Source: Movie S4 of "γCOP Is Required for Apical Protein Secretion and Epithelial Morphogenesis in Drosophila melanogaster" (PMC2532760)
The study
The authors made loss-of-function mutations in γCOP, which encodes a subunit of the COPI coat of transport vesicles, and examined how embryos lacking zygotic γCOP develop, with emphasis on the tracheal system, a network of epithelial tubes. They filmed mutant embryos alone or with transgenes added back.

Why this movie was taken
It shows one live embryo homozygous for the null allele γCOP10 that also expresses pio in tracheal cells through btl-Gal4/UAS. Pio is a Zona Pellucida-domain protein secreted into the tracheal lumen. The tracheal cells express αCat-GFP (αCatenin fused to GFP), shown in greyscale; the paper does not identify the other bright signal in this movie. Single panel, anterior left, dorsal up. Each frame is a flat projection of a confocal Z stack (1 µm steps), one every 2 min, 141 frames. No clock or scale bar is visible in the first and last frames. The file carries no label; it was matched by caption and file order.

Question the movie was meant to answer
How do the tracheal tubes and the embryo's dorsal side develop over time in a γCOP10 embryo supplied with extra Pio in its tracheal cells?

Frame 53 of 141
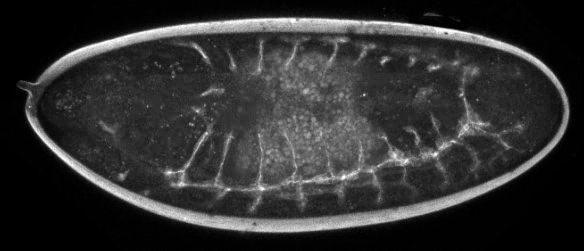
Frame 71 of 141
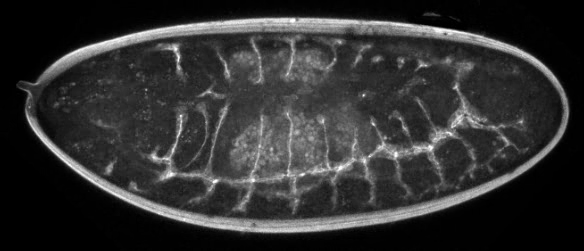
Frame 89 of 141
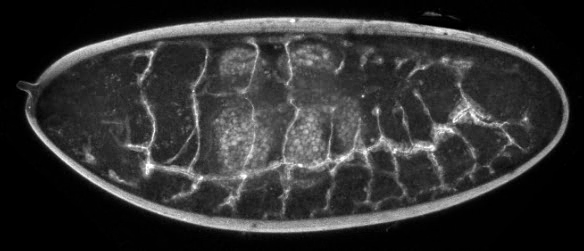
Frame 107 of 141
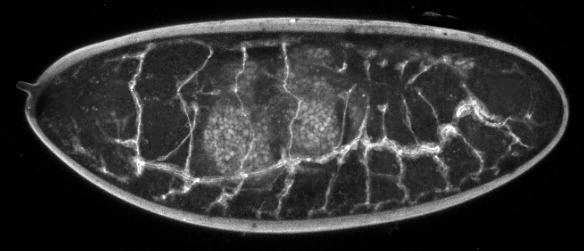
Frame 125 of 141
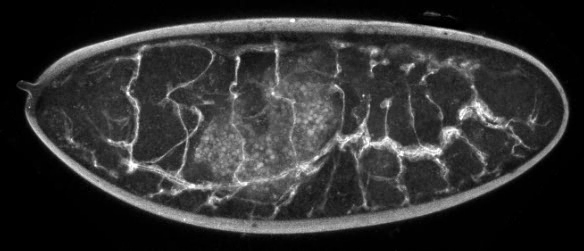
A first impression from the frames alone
The tracheal system stretches in front and bunches behind, and the strain boundary matches the fusion boundary. Seen: dorsal branches start almost evenly spaced. By the end the spacing of the anterior near-side branches is visibly wider, while branches 6-9 and their far-side partners are crowded. The anterior trunk is thin, dimmer and smoothly bowed. From about the fifth or sixth branch backward it is thick, bright and folded. The change is abrupt, and the same position separates pairs that join (1-5) from pairs that do not (6-9). Known: head involution and gut reshaping load the body axis late in embryogenesis. Inference: anterior pull may stretch the front metameres and slacken those behind a fixed point such as an unclosed dorsal gap. Fusion failure may then depend on local mechanics and geometry more than on Pio or on the tracheal cells. The brighter posterior αCat-GFP may simply be the same junctions packed into less length.

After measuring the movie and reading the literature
Open-backed fly embryos stretch in front, pinch mid-body
In three of three fly embryo films where the back fails to seal, but not in the one where it seals, the front of the breathing-tube system lengthens while a short stretch in mid-body shortens; this stretching does not mark which left and right branches join.

When the back of a fly embryo seals, left and right tracheal branches meet at the midline and head involution then carries tissue forward. The first reader saw the tracheal system stretch in front and bunch behind, and suggested that this strain may decide which pairs join.

The missing and contrary tests come first. There is one embryo per genotype, all movies are flat projections, and nothing marks the epidermis or measures force; cause is therefore untested. The front/rear contrast depends on the dividing line: split at branch 5 it is 1.56 against 1.10 in this movie, but split at branch 7 it is 1.31 against 1.40, and the other two open embryos behave likewise. Spacing was uneven from the start, and the brighter rear trunk is already there at frame 41 and in the closed control.

What is seen is narrower. Branches 1-5 spread apart more than the rest in 3 of 3 open embryos and in 0 of 1 closed embryo. Front/back ratios are 1.56/1.10 (this movie), 1.45/0.91 (γCOP10 alone) and 1.28/1.04 (γCOP restored in tracheal cells, still open), against 1.19/1.22 in the closed genomic rescue; optical flow agrees in sign for the open embryos and gives 1.25/1.16 for the last. Bunching is confined to a short block, branches 5-7, which shortened in the same 3 of 3 and lengthened in the closed one. I chose that block afterwards, and out-of-plane folding may contribute. Behind it the trunk lengthened in this movie.

Strain does not mark joining. In the tracheal-rescue embryo segment 4-5 lengthened 1.48-fold by hand and 1.63 by flow while pairs 4 and 5 stayed apart. In γCOP10 alone, segment 2-3 was at 1.58 before pair 3 joined. Here pairs 1-4 joined when front stretch was only 1.1-1.2. One result points the other way: segment 4-5 reached 1.41 before pair 5 joined. That same tracheal-rescue result also speaks against a strict anchor at the hole.

The best reading, at about 60%, is that failed closure changes how late elongation is shared and separately keeps facing branches apart. Figure 4D draws the hole over unjoined pairs. The source paper reports the hole and rear trunk breaks; I found no metamere spacing there. The nearest known paper I opened, PMC13260368, already couples trachea to epidermis, has both elongate forward as head involution follows closure, and shows wavy trunks when closure is delayed. What remains new is the uneven share among metameres, above all the short 5-7 block, and its mismatch with joining. Several dorsal-open embryos with intact COPI and 3D lengths would test it.

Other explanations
1. Stretch or slack decides which pairs join (first reader): about 8%. For: in the main movie the final limits agree (DB5/6), and DB4-5 stretched to 1.41 before pair 5 joined. Against: S3 segment DB4-5 stretched 1.48/1.63 with pairs 4 and 5 unjoined (both methods); S1 segment DB2-3 at 1.58 (frame 105) with pair 3 unjoined until about frame 130; pairs 1-4 of the main movie joined when front stretch was 1.1-1.2. The S3 rear joined pair is not a clean counterexample: its flanking segment DB7-8 reads 1.32 by hand and 0.87 by flow at frame 105.
2. γCOP loss inside tracheal cells: about 15% as main cause. For: the paper finds trunk breaks mostly in rear segments, and S3 is the weakest of the three open embryos by hand. Against: S3 still shows the pattern.
3. Out-of-plane bending or tilt: about 10% for the DB5-7 shortening, less for the front lengthening. For: the trunk kinks there, flat projections only, and the closed embryo also bends near DB5 late. Against: 3 of 3 open versus 0 of 1 closed; x-only front ratio in the main movie is still 1.41.
4. Developmental delay or stage mismatch: about 7%. For: mutants are delayed; S2 starts more advanced. Against: at equal front stretch (about 1.2) back was 1.22±0.05 in S2 and 1.08±0.05, 1.04, 1.03 in main, S1, S3; the main difference is only about 2 SD.
5. Brightness as packed junctions: not supported.

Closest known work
PMC13260368 (EMBO Rep 2026; opened) is nearest. Same: epidermis and tracheal trunk are mechanically coupled; after dorsal closure, as head involution takes place, both elongate forward; delayed closure (kay1, or dominant-negative Moesin in epidermal stripes) gives a wavy, longer trunk, blamed on mismatch of trunk growth and epidermal movement. Differs: whole-trunk length in delayed closure. Left as new in what I read: how elongation is divided between metameres in γCOP embryos with a persistent hole, including a short DB5-7 block, and its mismatch with pair joining.
PMC2532760 (source; opened): hole outline and rear tracheal defects, no spacing.
PMC6469929 (abstract only): matching of epidermal segments during dorsal closure.
PMC9553006 (abstract only): head involution and closure defects in septate-junction mutants.

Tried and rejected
- My own earlier reading that the whole rear holds its length beside the hole: rejected. Segments in DB7-Tr10 lengthened in the main movie, and stretch extends beside the hole in S3.
- Split point: at DB7 the contrast vanishes or reverses in all three open embryos.
- Rear pair of S3 as joined-but-unstretched: hand and flow disagree, so dropped as evidence.
- Brightness gain through packing: ratio flat, and as high in the closed control.
- Tracking limits: flow against hand 3.4-5.7 px rms (main), 4.2-4.7 (S1), 7.4 (S3), 7.5 (S2); single-segment ratios often differ between methods (main DB5-6 1.03 against 0.58, DB6-7 0.60 against 0.86; S3 DB5-6 0.76 against 1.25, DB6-7 0.81 against 0.41), so only multi-segment sums are trusted.
- S2 branch identity is uncertain from frame 100; S1 DB9 was not found; S3 frame 141 and late S1 marks are approximate.
- Not runnable: 3D lengths, epidermal edge, laser cut, more embryos.

